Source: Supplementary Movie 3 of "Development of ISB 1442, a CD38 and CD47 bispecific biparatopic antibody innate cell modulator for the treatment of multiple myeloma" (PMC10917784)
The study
The authors engineer an antibody, ISB 1442, with two arms against CD38, a myeloma surface protein, and one low-affinity arm against CD47, a widely expressed 'don't eat me' signal that restrains phagocytosis. They compare it with existing antibodies against either target.

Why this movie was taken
It is the comparison condition with the anti-CD47 antibody hu5F9 (magrolimab) at 8 nM; a companion movie uses ISB 1442. Human monocyte-derived macrophages (blue, CellTrace Violet) are co-cultured with two versions of the NCI-H929 myeloma line: CD38-positive wild type (red) and CD38 knockout (green). The tumor cells carry CFSE or Far-Red dye; colors mark cell identity, not a signaling event. Single merged panel, confocal, 20x water immersion. The methods give one image every 5 min for about 2 h (26 time points); this file has 22 frames with no printed clock, so its exact span is unsure. Scale bar 20 µm.

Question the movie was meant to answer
With this antibody present, how do the macrophages interact with each of the two tumor cell populations over time?

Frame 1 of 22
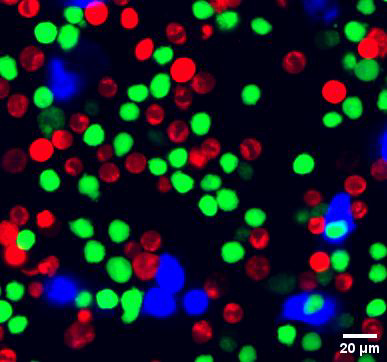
Human macrophages share this culture with two versions of one myeloma line, wild-type cells carrying CD38 and knockout cells lacking it. Macrophages normally weigh "eat" cues, including antibody Fc tails read by Fcγ receptors, against CD47, which binds SIRPα on the macrophage and restrains the actin and myosin machinery that closes a phagocytic cup. Hu5F9 blocks CD47. It is known to be an IgG4, so it should engage Fcγ receptors only weakly and mainly remove the brake. Because it does not recognise CD38, both tumor lines should be vulnerable if they keep similar CD47; the movie tests whether macrophages take both.

Tumor cells far outnumber macrophages here, and most are rounded, separate and out of a macrophage's reach, so contact probably limits uptake. Engagement has nonetheless begun. Two macrophages, both toward the right, each have a knockout cell's dye within their own outline, suggesting engulfment before filming started, although one optical plane cannot fully exclude a cell lying over the macrophage. Wild-type cells touch the upper of these two macrophages, and a large one presses against the three-macrophage cluster, but these remain outside. Variable dye brightness among wild-type cells probably reflects uneven loading or focal depth, so I would not read it as injury.

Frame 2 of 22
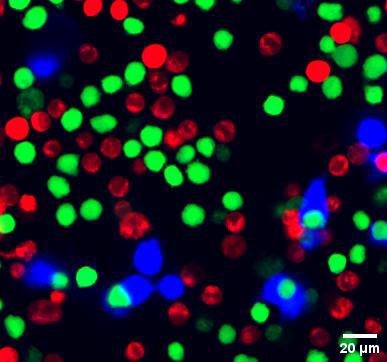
Macrophages are now closing on knockout cells they were only touching, the response expected if CD47 blockade frees them to eat without needing CD38. In the three-macrophage cluster, the lower-left macrophage has spread around adjacent knockout material, which now lies within its outline, so a phagocytic cup has probably advanced around it. The macrophage to the left also overlaps its neighbouring knockout cell more, perhaps an earlier stage. The tall macrophage on the right keeps its knockout cargo and extends toward another, though overlap in depth could mimic uptake there.

Contact alone does not commit a macrophage: the large wild-type cell pressed against the cluster has largely come away without being eaten. Wild-type cells are not spared, however. A macrophage at the right edge appears to hold one, and another holds a knockout cell; both came into view as the whole field shifted, so their uptake cannot be timed. That common shift is not cell migration.

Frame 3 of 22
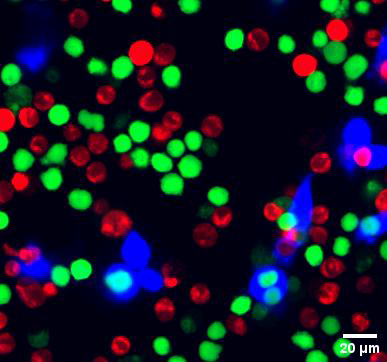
Phagocytosis is moving from contact to enclosure in some macrophages, while other contacts prove reversible. In the three-macrophage cluster, the lower-left macrophage has rounded up, with its dye now forming a complete rim around the knockout cell. Its cup has probably sealed into a phagosome within about one frame interval, nominally 5 min. Below the tall macrophage, its neighbour now holds two knockout bodies instead of one. The second may be a fresh meal, or cargo that was out of focus or has split.

Other engagements loosen. The left macrophage's knockout cell now sits outside it, and the knockout cell that the tall macrophage had rimmed lies partly beyond its edge, so a rim seen in one plane need not mean a sealed phagosome.

Wild-type cells are also engaged. One overlaps the left macrophage, macrophage dye rings a dim one at the tall macrophage's base, probably a cup advancing around it, and the right-hand macrophage group retains its wild-type cargo. CD47 blockade thus appears to permit attack on both lines, without guaranteeing that each contact ends in engulfment.

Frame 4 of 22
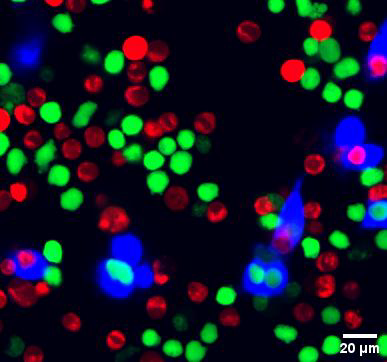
Macrophages are now enclosing wild-type cells as fully as knockout cells, as expected if hu5F9 lifts the CD47 brake without needing CD38. The left macrophage, which overlapped a wild-type cell at its upper margin, now has dye all around it. Its cup has probably closed within one interval, while a second wild-type cell and two knockout cells stay outside, only touching. At the upper right edge, a macrophage overlaps the upper part of its wild-type cell, which has only now come fully into view, so that uptake looks incomplete.

The macrophage below the tall one keeps two separately rimmed knockout bodies, now side by side, which supports two phagosomes being moved within it. In the three-macrophage cluster, the lower-left member's cargo has moved against the upper member, where the two macrophages' dyes merge. The tall macrophage's knockout neighbour sits mostly outside, so that contact remains incomplete, while the dim wild-type cell at its base stays ringed. Away from macrophages, tumor cells mainly drift and tumble, showing no sign of direct killing.

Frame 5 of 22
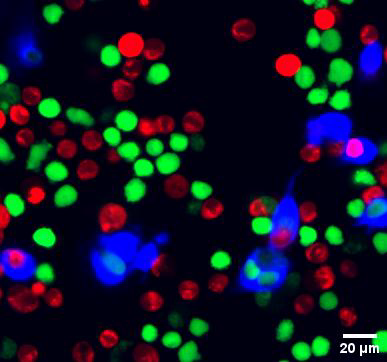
Macrophages that have already eaten are still spreading and probing, so a first meal has not switched off their appetite. The macrophage beneath the tall one has widened, and its dye now rims a third, dim knockout body above the first two. A knockout cell just as dim lay beside it in the earlier frames, so this is probably a new cup closing around it. An isolated macrophage far from the cluster now also rims a faint knockout cell that had lain about 10 µm away. In the three-macrophage cluster, the upper macrophage spreads back toward the large wild-type cell it had lost, and its right-hand partner extends a process. In the right-hand group, a formerly round macrophage reaches a free wild-type cell, while its neighbour keeps its own wild-type cargo.

The cluster's knockout cargo loses about half its dye, while most free knockout cells change little. Phagosome acidification can quench CFSE, if that is its dye, but a focal shift could contribute.

The left macrophage retains its wild-type meal as one knockout cell separates. The upper-right macrophage no longer shows its wild-type cell, which has slipped out or left the focal plane.

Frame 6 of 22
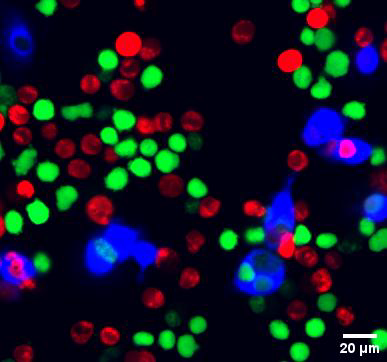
Macrophages that already hold prey are processing it while probing for more. The left macrophage's wild-type meal has changed from a compact ball to an irregular, hollow shape with a separate piece above it. This probably means the corpse is deforming or breaking up as its phagosome matures, though a second cell in the same plane could look similar. A small wild-type cell that was free now presses into this macrophage's lower margin, a possible new target.

In the right-hand group, the macrophage with the bright wild-type cargo extends toward a second, dimmer wild-type body lying in the gap beside it, without a rim around that body. Its upper neighbour has let go of the wild-type cell it had reached.

The macrophage beneath the tall one has rounded, with distinct rims around three compartments. The uppermost is much dimmer than the others but keeps knockout dye at about the level of the dim cell that lay beside it earlier, which fits a weakly stained meal better than an empty vacuole. At the tall macrophage's base, the dim wild-type body stays within a rim, while a bright wild-type cell beside it lies mostly outside.

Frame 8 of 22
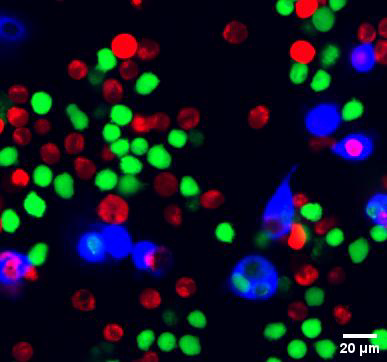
Macrophages are letting go of neighbours and committing to individual targets. The right-hand member of the three-macrophage cluster has withdrawn its thin process, rounded and separated while advancing onto the wild-type cell it touched. Its dye now overlaps the bright side of that cell and extends faintly around the dim side, so a phagocytic cup is probably closing, though the far rim is not clearly sealed. Actin-driven membrane advance would explain this within about two intervals. The upper member still only touches the large wild-type cell. The tall macrophage now has its dim wild-type prey almost wholly inside its outline, probably a slow uptake from its base.

The lower-left cluster member's knockout cargo has become smaller and speckled, which fits phagosome maturation or a change of focal plane. A macrophage at the right edge now shows wild-type signal beside its knockout cargo, so one macrophage may hold both lines.

In the right-hand group, the dim wild-type body lies outside as the two macrophages part, another contact released. The upper-right macrophage again shows faint wild-type signal inside its outline, so its cargo may only have left focus.

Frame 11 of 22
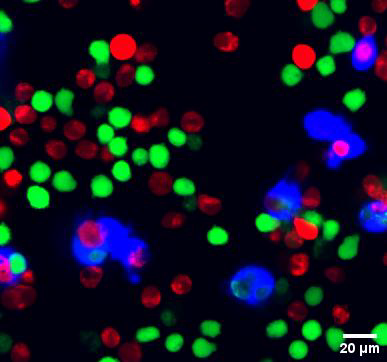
Macrophages in the three-cell cluster now engage the large wild-type cell that had stayed out of their grip. Within one interval the lower-left macrophage, already carrying knockout cargo, spreads up beside it, and the cell is drawn about 19 µm down against the cluster. Actin-driven extension followed by myosin pulling would explain this, but macrophage dye over the cell stays faint and the upper rim never closes, so it is a partial cup, not a sealed phagosome.

The right-hand member rejoins the cluster with a thin rim around its wild-type prey, which then turns irregular, supporting engulfment and possibly early breakdown. The left macrophage closes a rim around a bright knockout cell beside its wild-type cargo, so one macrophage probably takes both lines.

The macrophage beneath the tall one loses about a third of its knockout dye in one interval, while free knockout cells and its own dye hold steady, so its meals are probably acidifying or breaking down.

The tall macrophage retracts its process and rounds up, with dim wild-type and faint knockout signals inside its outline. Wild-type signal brightens in the upper-right macrophage, strengthening the case that its cargo had merely left focus.

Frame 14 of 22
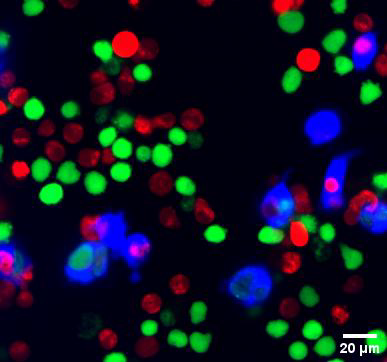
Macrophages carrying prey still migrate and hunt. In the right-hand group, the macrophage with bright wild-type cargo leaves its empty partner, its cargo moving about 22 µm in three intervals. It polarises and reaches a dim wild-type body with a thin process, which soon forms a rim around it; the cell body follows, leaving a tapered tail and bringing the body inside its front end. Actin protrusion followed by rear contraction would explain this.

The lower-left cluster macrophage lets its partial cup slip from the large wild-type cell, which stays against the upper member. It now holds a second, nearly cell-sized knockout body whose source is unseen, so that may have entered from another plane. A smaller wild-type cell that had drifted up to its underside is overlapped by a process and is gone from view one interval later. It was probably drawn in, since a trace of wild-type dye shows inside the macrophage, though it could have left the plane.

The left macrophage's knockout prey elongates and loses about two thirds of its dye, fitting uptake with early quenching, or a focal shift. At the right edge, bent wild-type material is pressed against a macrophage that overlaps one end, perhaps a cell being pulled in, though two touching cells are possible.

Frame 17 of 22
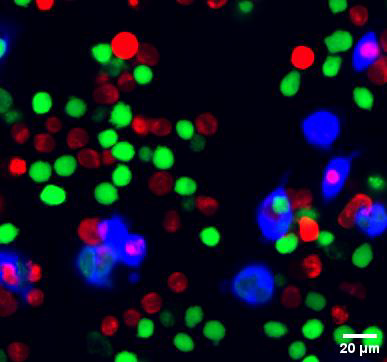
The tall macrophage now appears to carry both tumor lines, as expected if hu5F9 acts without needing CD38. A bright knockout body appears abruptly where only faint signal lay, bulges toward the macrophage's right-hand edge, then sits more within its outline beside dim wild-type material. No neighbour was seen entering, so this may be a cell captured above or below the plane, or earlier cargo moving into focus. Its brightness suggests little acidification so far, if the dye is CFSE.

The lower-left cluster macrophage probably holds both lines too. Wild-type dye now shows in the compartment of its older knockout meal, supporting uptake of the wild-type cell that vanished from its underside. Its second knockout body loses about half its dye and turns patchy, and the compartments beneath the tall macrophage lose their sharp rims; phagosome maturation would explain both, although focus may contribute. The dim body in the migrating macrophage disappears within one interval, too abruptly to read as digestion.

Other engagements are stalled: the cluster's upper macrophage still only overlaps the large wild-type cell, and the bent wild-type material at the right edge is not drawn in further. Removing the CD47 brake does not itself supply a strong eat signal.

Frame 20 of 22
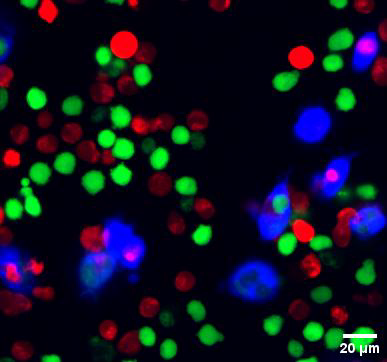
Processing of earlier meals dominates this interval, rather than new captures. The tall macrophage narrows and elongates while its knockout body dims modestly within its outline; that suits internalised cargo entering an acidifying phagosome, if its dye is CFSE, though focus could contribute. The migrating macrophage's wild-type cargo stays bright but has shrunk steadily, from about 10 µm across in the early frames to about 7 µm, as a corpse being condensed would. In the three-macrophage cluster, knockout dye in the lower-left member becomes more diffuse, probably as the corpse breaks down. The upper member still has not enclosed the large wild-type cell.

The migrating macrophage also abruptly shows a side lobe containing dim wild-type signal: either its vanished prey returning to focus, or a new process reaching the wild-type cell beside the tall macrophage.

A large, bright knockout cell with no macrophage touching it stays smoothly oval, then becomes an elongated body with a chain of small beads within one interval. Dying monocytes send out such beaded strings (PMC4490561), so apoptotic fragmentation is the likeliest reading. It need not be due to hu5F9, which did not directly induce apoptosis in leukemia cells (PMC4577081); similar beading appears under a control antibody in this study.

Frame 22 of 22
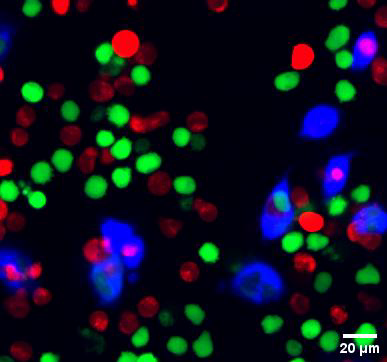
Macrophages end the movie holding meals from both tumor lines, but most contacts remain incomplete. The tall macrophage's dye increasingly overlaps its knockout body while dim wild-type material stays beside it, supporting uptake of both. The cluster's lower-left member elongates with its knockout dye still diffuse, and the upper member still only overlaps the large wild-type cell. At the right edge, bent wild-type material slides beneath its macrophage but stays mostly outside.

The migrating macrophage withdraws its side lobe and keeps its compact wild-type cargo, so the dim prey was probably never securely enclosed. A knockout cell brightens into view against its front end, opposite the tapered tail, without being engulfed.

The beaded knockout cell's main body rounds up while its beads spread, then fade, favouring blebbing death over division, though focus could explain the fading.

Hu5F9's independence from CD38 fits what we see, but without counts or an untreated control, this movie cannot establish equal uptake or the antibody's contribution.

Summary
Macrophages weigh "eat" cues against CD47, which signals through SIRPα to restrain phagocytosis. Hu5F9 blocks CD47 and does not need CD38, so both tumor lines should be exposed. At a nominal 5 min per frame, the movie spans about 105 min.

Two macrophages already appeared to hold knockout cells at the start; one of these cells slipped out by frame 4. By then (about 15 min), macrophage dye rimmed knockout cells in the cluster and beneath the tall macrophage, and wild-type cells in the left and right-hand macrophages. By frame 8 (about 35 min), the macrophage beneath the tall one held three compartments, and the tall one had almost enclosed dim wild-type prey. In frame 11 the left macrophage rimmed a knockout cell beside its wild-type cargo. Around frames 13 to 15 the lower-left cluster macrophage probably took a wild-type cell that had drifted up to it, while another loaded macrophage migrated about 22 µm.

Later, older knockout meals dimmed and became diffuse, probably through phagosome maturation, while new captures were few. Many contacts never became enclosure, and most tumor cells stayed free and out of reach.

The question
Macrophages engaged both populations, touching, releasing and sometimes enclosing each. Knockout cargo is clearest in frames 3 to 8 and 11 to 14. Wild-type cargo is clearest in frames 4, 8, 14 and 22. The left, tall and lower-left cluster macrophages each probably took both lines. This fits a blocker that does not need CD38.

The movie answers the question partly. It shows that lacking CD38 does not protect a cell from apparent uptake, but not whether uptake is equal. As a crude measure, late in the movie about 16% of wild-type and 9% of knockout dye area overlaps macrophages, against about 19% and 4% in the ISB 1442 movie. That points to more CD38 dependence with ISB 1442, but counts contact as well as uptake, in one field each. The study's control-antibody movie, on another myeloma line, also shows macrophages overlapping tumor cells, so only complete rims are good evidence of engulfment. Without a matched control, hu5F9's contribution cannot be assigned.

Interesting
First, knockout and wild-type cargo age differently. Total knockout dye in the macrophage beneath the tall one falls by about three quarters between frames 4 and 22, with one abrupt drop of a third between frames 9 and 10, while typical free knockout cells lose only about a tenth. The migrating macrophage's wild-type cargo stays bright but shrinks from about 10 to 7 µm across. Acidification may quench CFSE more than Far-Red, so late counts could underestimate knockout uptake. I am confident of the difference, less so of the cause. Swapping the dyes and blocking acidification with bafilomycin would test it.

Second, appetite varies: one large right-hand macrophage looks empty in frames 4 to 22 while neighbours carry prey. It may differ in polarisation or receptor levels, or simply lack reachable prey. The emptiness is fairly secure in this plane. Tracking z-stacks, then staining for SIRPα and Fcγ receptors, would help.

Third, the cluster draws in a large wild-type cell in frames 9 to 11 with a partial cup, then loosens it and only overlaps it until frame 22. Prey size or weak pro-phagocytic signalling could stall the cup. The stall is likely; its cause is a guess. Actin imaging, size-sorted prey and an added opsonising antibody would separate these.

